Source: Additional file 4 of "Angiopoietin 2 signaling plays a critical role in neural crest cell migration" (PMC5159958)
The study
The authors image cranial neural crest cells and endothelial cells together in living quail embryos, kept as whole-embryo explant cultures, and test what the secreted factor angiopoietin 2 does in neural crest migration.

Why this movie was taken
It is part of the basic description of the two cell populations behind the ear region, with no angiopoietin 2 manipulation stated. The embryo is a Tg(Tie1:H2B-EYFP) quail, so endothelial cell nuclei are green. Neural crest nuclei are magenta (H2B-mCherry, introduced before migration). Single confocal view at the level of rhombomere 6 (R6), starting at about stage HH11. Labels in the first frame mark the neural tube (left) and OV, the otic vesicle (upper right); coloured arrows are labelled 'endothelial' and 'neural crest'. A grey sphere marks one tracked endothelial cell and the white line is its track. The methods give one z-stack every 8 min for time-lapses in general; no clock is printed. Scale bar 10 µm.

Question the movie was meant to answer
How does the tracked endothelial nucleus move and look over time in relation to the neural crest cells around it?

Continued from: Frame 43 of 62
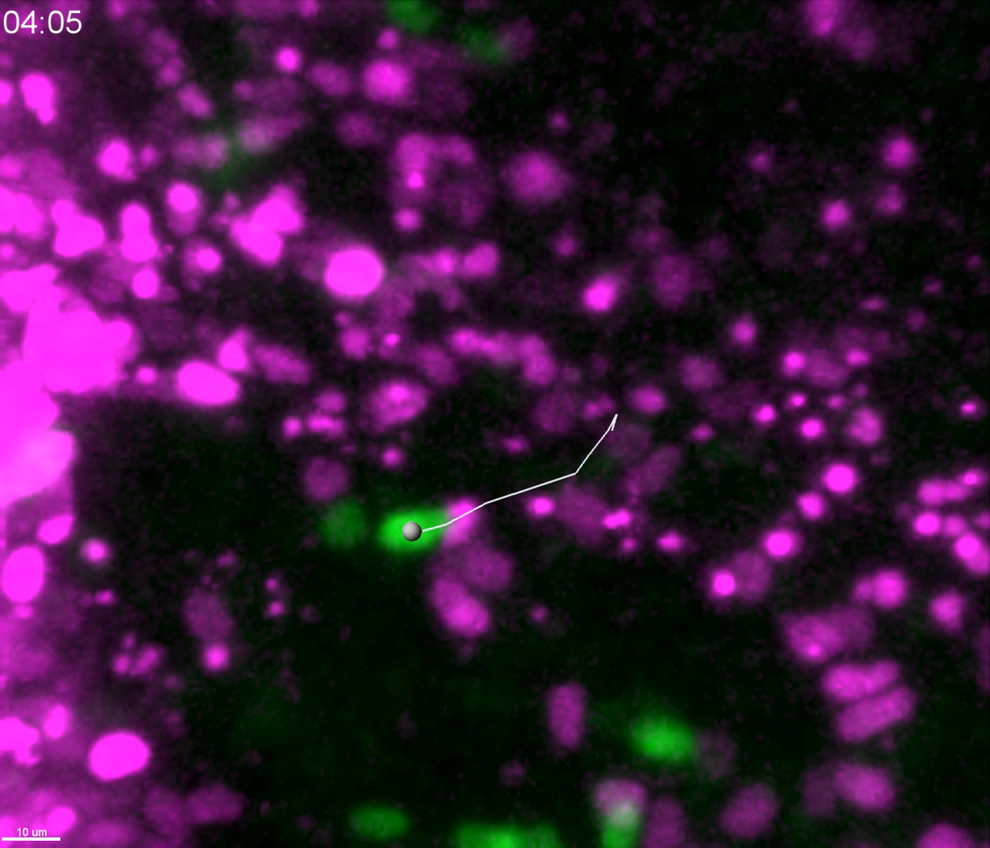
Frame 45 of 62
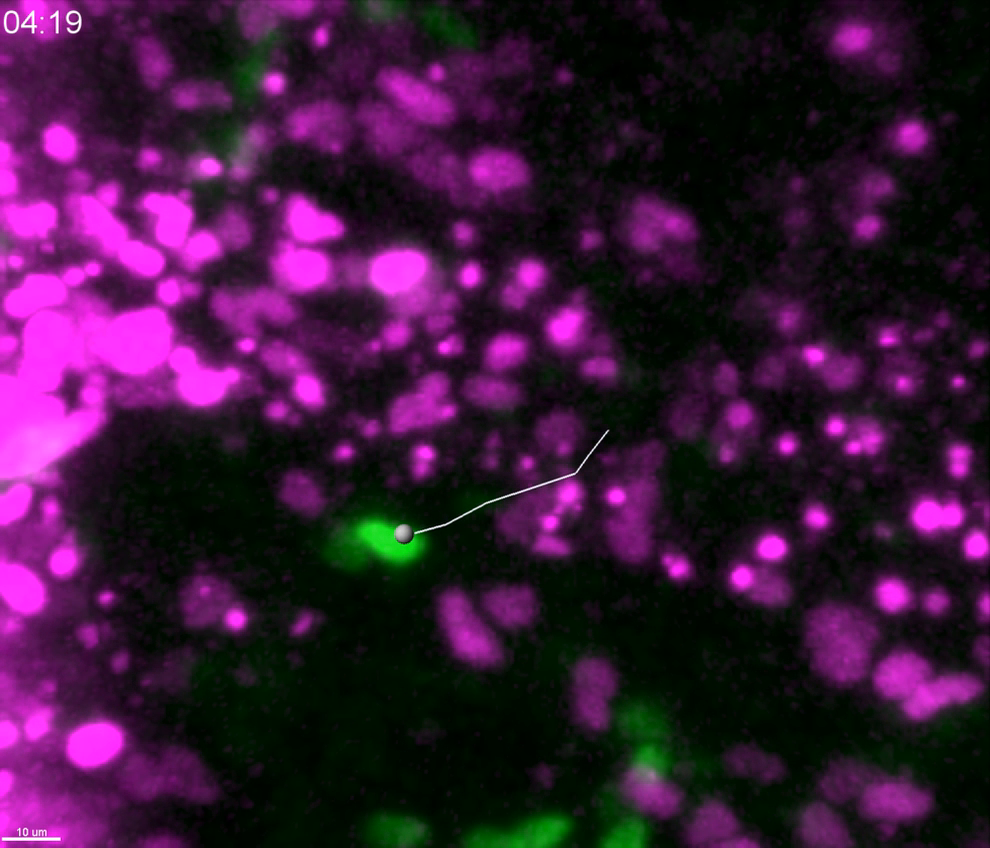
The tracked endothelial cell settles against its neighbour beside the tube. Its nucleus creeps only about 3–4 µm medially, while the neighbour's slips about 4–5 µm posteriorly, so the gap closes by 04:12 and the two H2B-EYFP signals partly overlap by 04:19. The tracked nucleus stays about 12 µm long but tilts, perhaps as it accommodates the other cell. Stopping where they meet strengthens the case for adhesion over chance convergence, though the nuclei may lie at different depths and no junction is visible.

Crest cells clear the pair's lateral side: the two nuclei posterior to it move about 4–8 µm posterolaterally and separate. None stays with the endothelial cells, so the encounter looks transient.

Near the tube, emigration continues cell by cell. One intact bright nucleus advances about 8 µm laterally, while another, more posterior, barely moves. A lobed bright mass just medial to the advancing one resolves into two bodies, either overlapping cells separating or a division; no metaphase plate is seen to decide.

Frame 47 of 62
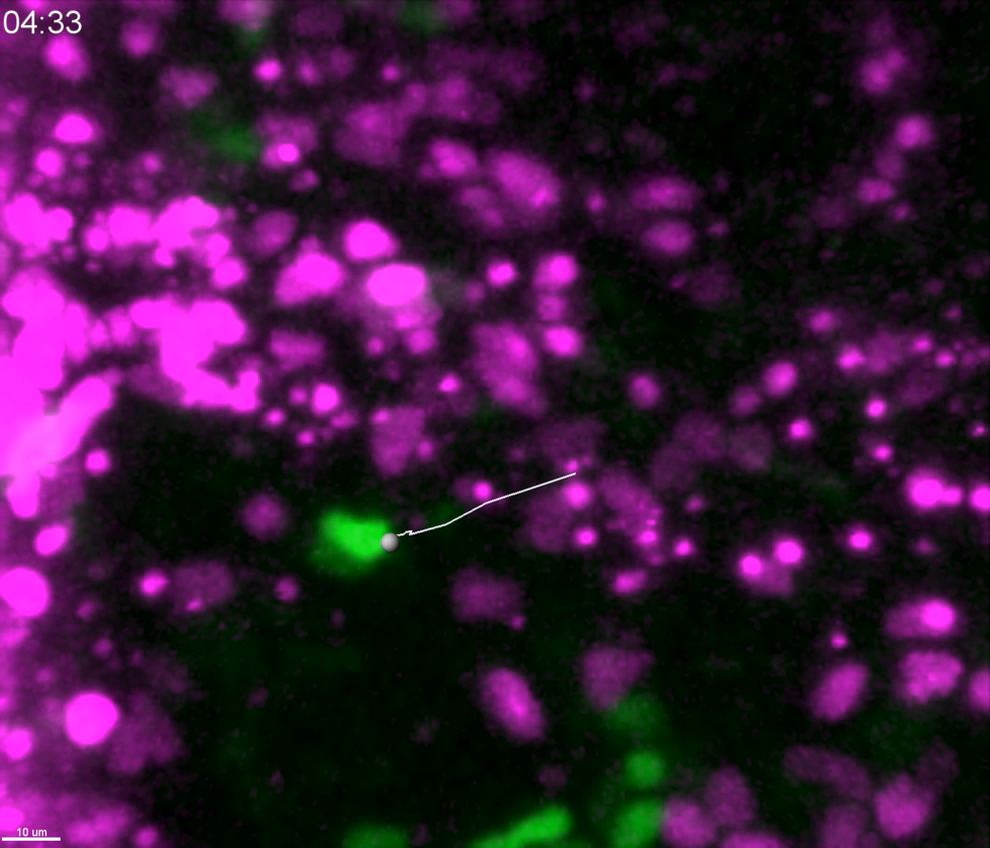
The tracked endothelial cell presses farther over its neighbour instead of moving on. Little changes by 04:26; in the next step its bright nucleus and lateral edge shift about 5–6 µm medially, while the medial edge of the neighbour's signal barely moves. The pair shortens by about 5 µm, and the neighbour's fainter H2B-EYFP remains only as a rim along the posteromedial side. One nucleus sliding above or below the other would do this; compaction between adhering cells, perhaps by actomyosin tension, could contribute. Little labelled crest lies within about 15 µm of the pair, so crest crowding in this plane does not explain the halt.

The crest cells posterior to the pair part: the brighter nucleus goes about 15 µm posterolaterally, mostly in the last step, while the other stays within about 4 µm. Another crest nucleus just anteromedial to the pair moves about 7 µm medially, so the crest bias is still not one-way.

Near the tube, one bright crest nucleus moves about 10 µm laterally to draw level with the earlier-advancing one, now nearly stationary, so emigrating cells alternate runs and pauses individually.

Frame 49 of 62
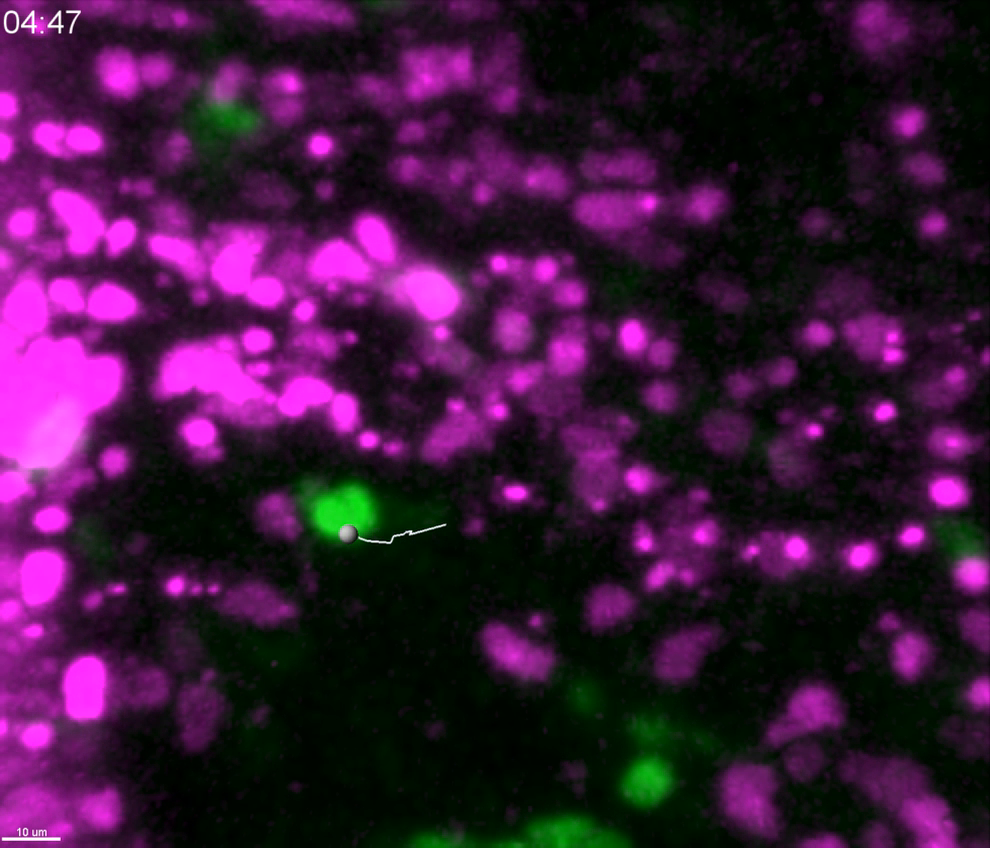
The tracked endothelial cell and its neighbour change sides rather than remaining a fixed pair. At 04:40 the bright H2B-EYFP nucleus lies anterolaterally and the fainter one posteromedially. By 04:47 the bright nucleus is rounded, about 11–12 µm across and 3 µm farther anterior, and the faint patch is anteromedial to it. The neighbour's nucleus has therefore probably slid round or under the tracked one, so compaction is unlikely to be the main process. The tracking marker moves about 7 µm medially, but the bright nucleus much less over the last step. Another very faint endothelial signal lies just lateral to the pair, possibly a third cell out of focus.

A crest nucleus medial to the pair closes a gap of roughly 4 µm and comes to abut it; another just posterior apparently moves about 10 µm posterolaterally, although a brighter crest nucleus farther posterior vanishes in the same step and the two could be confused. Anterior to the pair, the crowded crest group near the tube spreads laterally into a chain-like row, and its brightest neighbour advances about 6 µm outward. Crest outflow therefore continues around the endothelial cells, with no sign of being blocked.

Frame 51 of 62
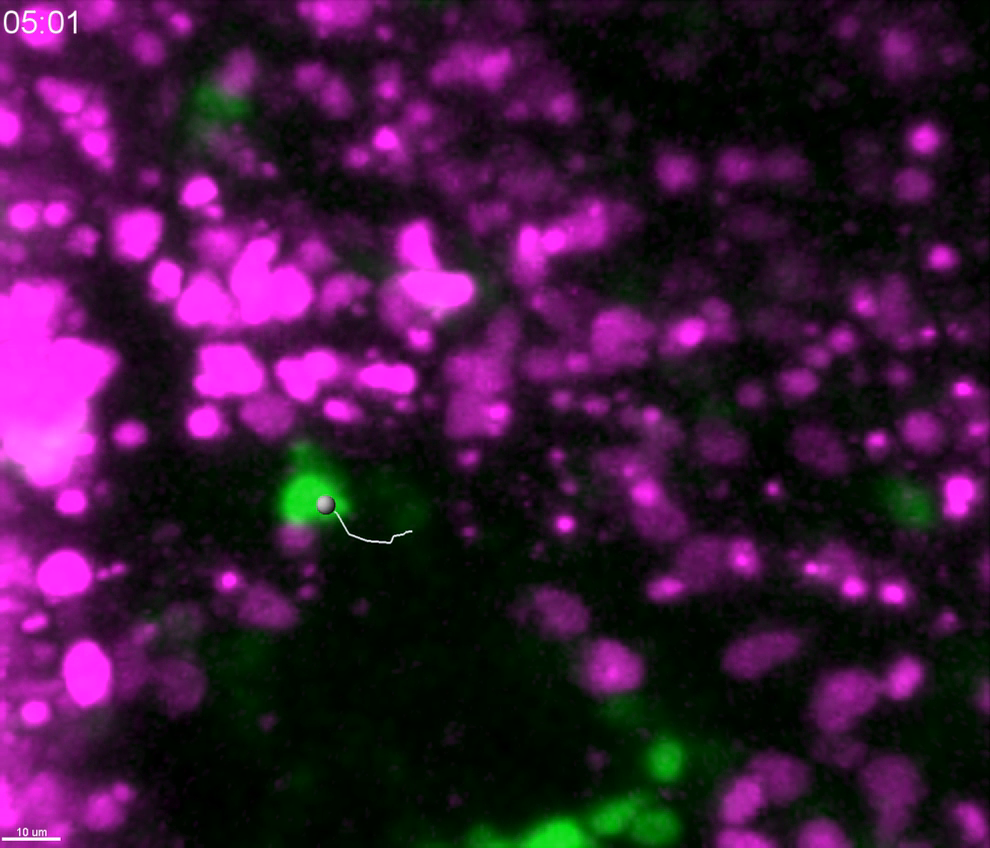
The tracked endothelial cell makes a short anteromedial move while its neighbour's nucleus probably works round its anterior side. At 04:54 the bright H2B-EYFP nucleus barely shifts, but a fainter tongue lengthens anteromedially; by 05:01 the nucleus has moved about 5 µm medially and the tongue is shorter and more directly anterior. Since the fainter signal lay anteromedially just before, the tongue is more likely the sliding neighbour than a drawn-out part of the tracked nucleus, though the two cannot be separated fully. Either way, contact has not fixed the pair in place. The faint lateral endothelial signal persists.

The abutting crest nucleus stays medial until 04:54, then slips about 5 µm posterolaterally around the endothelial margin. The two cells yield space to each other, perhaps by mutual displacement, with neither visibly stopped.

Anteriorly, the crowded crest row resolves into separate clusters as its outer end extends roughly 10 µm laterally, consistent with continued dispersal. The posterior endothelial strand advances several µm anteriorly and shows more distinct nuclei, supporting collective assembly there, although cells entering the imaged plane could contribute.

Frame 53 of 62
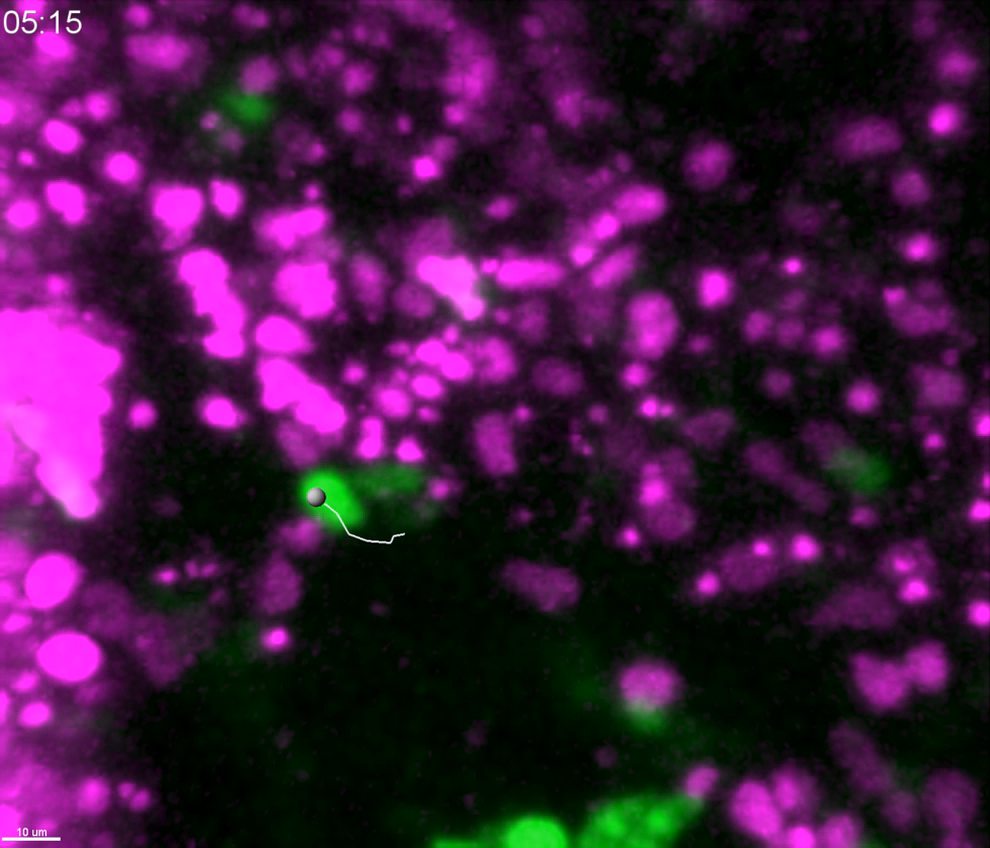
The paired endothelial nuclei beside the tube slide apart again, so their overlap looks like a loose encounter rather than a fusion into a fixed cord. By 05:08 the fainter signal has passed from the anterior to the anterolateral side of the tracked nucleus; by 05:15 it is a distinct nucleus there, beside the bright oval one carrying the track. The neighbour has probably gone round the tracked cell from medial to lateral, although the separate faint signal just lateral to the pair leaves open that a third cell contributes. The bright nucleus shifts about 3 µm laterally, so its anteromedial move was not sustained.

Crest cells close in meanwhile: a bright group and a fainter nucleus beside it advance roughly 8–12 µm posterolaterally, bringing the fainter nucleus against the pair's anterior margin. Elongated crest nuclei farther lateral give way to smaller, unequal bodies, suggesting more fragmentation, though cell mixing could contribute.

Near the posterior strand, a single endothelial nucleus moves about 8 µm anteriorly and meets a crest nucleus advancing about 7 µm posterolaterally. They now partly overlap, another opposite-direction encounter without visible blockage so far.

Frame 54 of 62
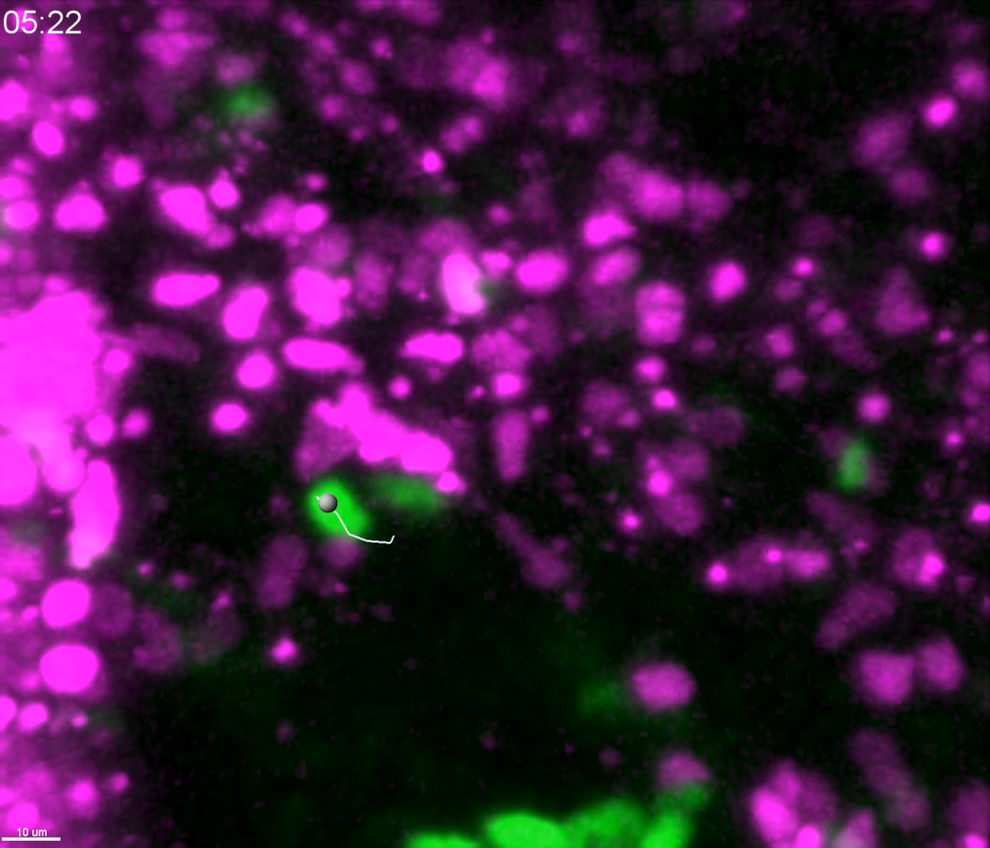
The endothelial pair beside the tube separates further while crest cells pass along both of its sides. The tracked cell's nucleus drifts only about 2 µm posterolaterally and keeps its oval shape. The fainter nucleus moves nearly 4 µm the same way, opening a narrow gap between them. Neither looks squeezed, so their contact was probably transient, without a firm junction, though nuclei can part while cell edges still touch.

Anterior to the pair, the bright crest group advances at least 10 µm posterolaterally and merges with smaller crest bodies into a continuous band along the fainter nucleus. A faint crest nucleus probably slips about 7 µm laterally around the tracked cell's posterior margin. The crest therefore appears to flow around the endothelial cells without dragging them along.

Nearer the tube, the crest row resolves into separate nuclei, and a long crest nucleus draws slightly away from the tube's edge behind a narrow gap, perhaps beginning to emigrate. Near the posterior strand, the overlapping endothelial and crest nuclei no longer coincide; faint endothelial signal now lies medial to the crest nucleus, suggesting they passed, unless focus changed.

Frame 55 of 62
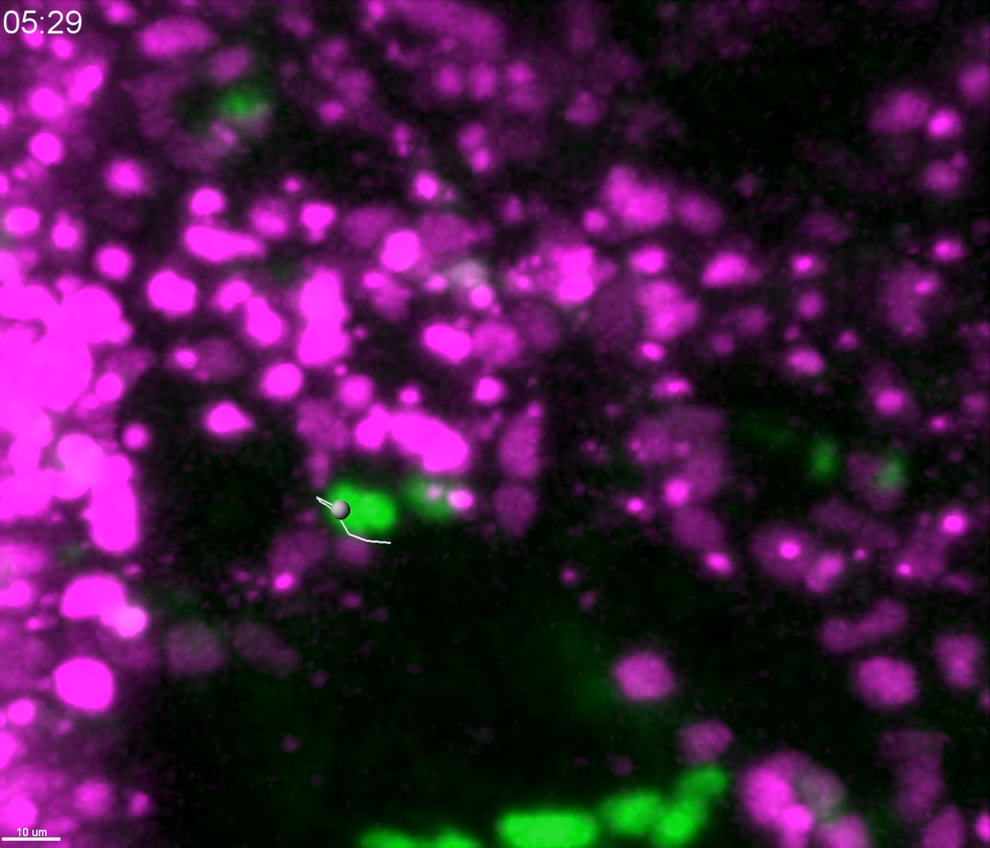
The tracked endothelial cell drifts back laterally, against its earlier medial run, and its neighbour goes the same way. The tracked nucleus shifts about 4 µm and turns from an oblique oval to one lying across the embryo's axis. The fainter nucleus moves a similar distance, so their narrow gap persists. Loose adhesion, a shared push from neighbouring cells, or tissue drift could all carry them together; the medial heading is evidently not fixed.

Crest cells anterior to them break up their band: its medial end is lost, leaving a rounded body and an elongated lateral mass. Two small crest bodies now overlap the fainter endothelial nucleus or abut its lateral side, without evidence of uptake. The long nucleus at the tube's edge merges with the tube signal again, so it has not yet emigrated.

The posterior endothelial strand reads as a clearer chain of nuclei, and its anterolateral end is brighter, supporting cord assembly, though focus may contribute.

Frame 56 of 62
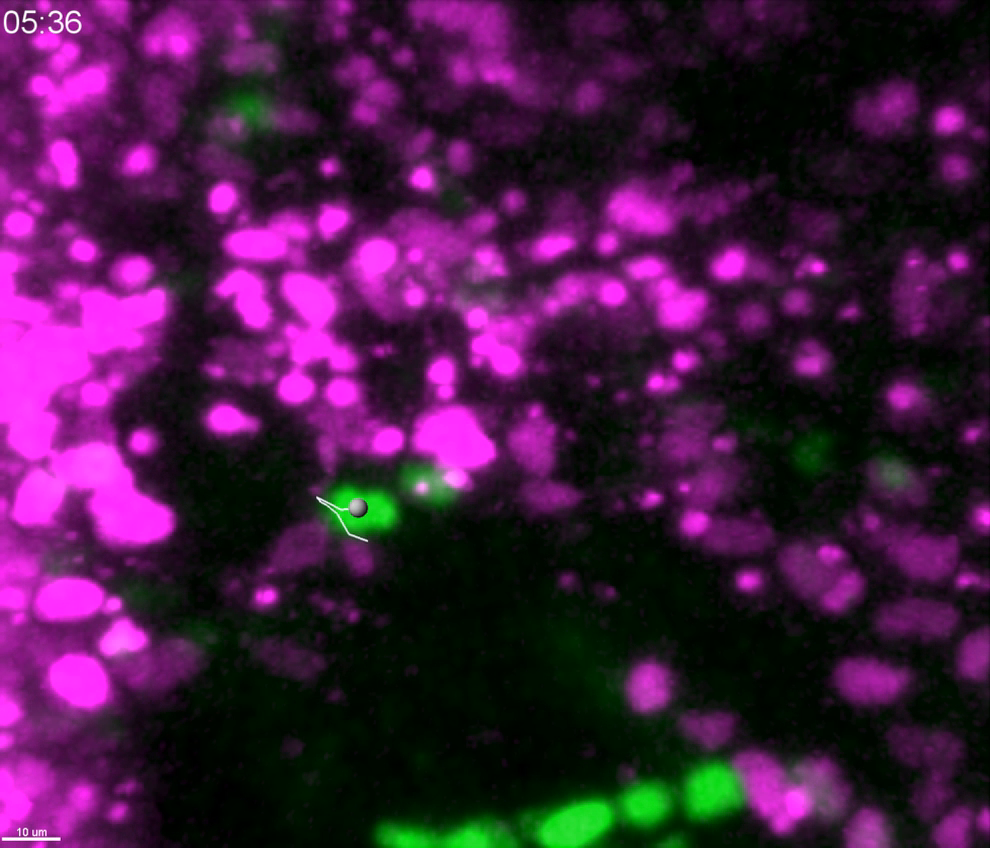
The tracked endothelial cell stops its lateral drift. Its nucleus moves less than about 1 µm and stays oval across the embryo's axis; the larger lateral step of the track marker mostly recentres it on the nucleus. The fainter neighbour shifts 2–3 µm anteriorly on its own, so simple tissue drift no longer explains the pair's behaviour well. The two small crest bodies still overlap or abut that neighbour after it moves, which makes adhesion or uptake somewhat more plausible, though depth overlap remains possible.

Just anterior, the elongated crest mass becomes compact and advances about 4 µm laterally, probably as its cells bunch together or one rounds up. Nearer the tube, a tall crest mass resolves into an oval nucleus and irregular pieces, from separating cells or fragmentation. Two bulges of crest signal extend about 6 µm from the tube's edge without detaching, consistent with continuing emigration.

The posterior endothelial chain now shows distinct, aligned nuclei, its lateral end abutting crest nuclei, further supporting cord assembly.

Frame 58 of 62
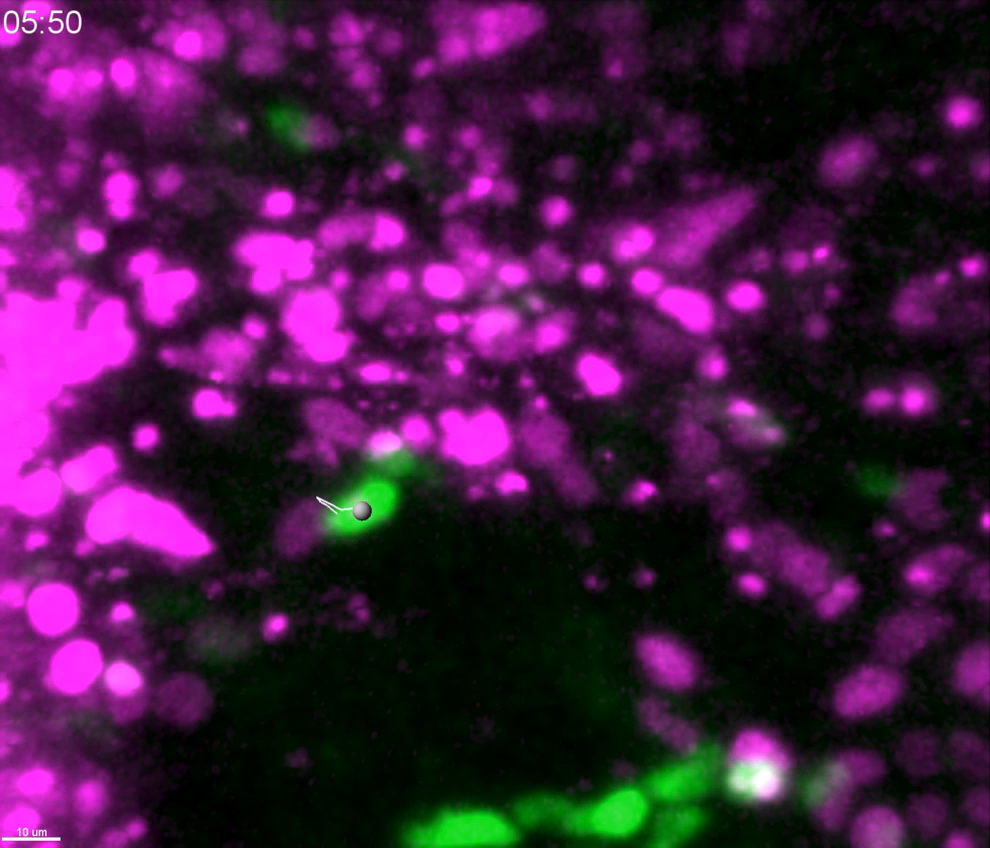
The tracked endothelial cell stays in place but turns and stretches toward its endothelial neighbour. Its nucleus shifts about 1 µm or less, yet goes from lying across the axis to an anterolateral-pointing oval by 05:43 and lengthens by 05:50. The fainter nucleus moves about 6 µm anteromedially and closes the gap, so the two signals nearly join again. Renewed tension through an adhesion could align them, though crest crowding or overlap in depth would look similar. The small crest bodies do not stay inside the neighbour's signal as it moves; one now caps its anterior edge, which weakens the case for uptake.

The posterior endothelial chain shifts laterally by roughly 4–7 µm, mostly by 05:43, keeping its order. This coordinated step fits linked cells in a forming cord. Its leading nucleus now overlaps a crest nucleus, perhaps passing over or under it.

At the tube, one crest bulge separates and a larger crest mass tapers posterolaterally, its tip advancing about 6 µm, so emigration continues.

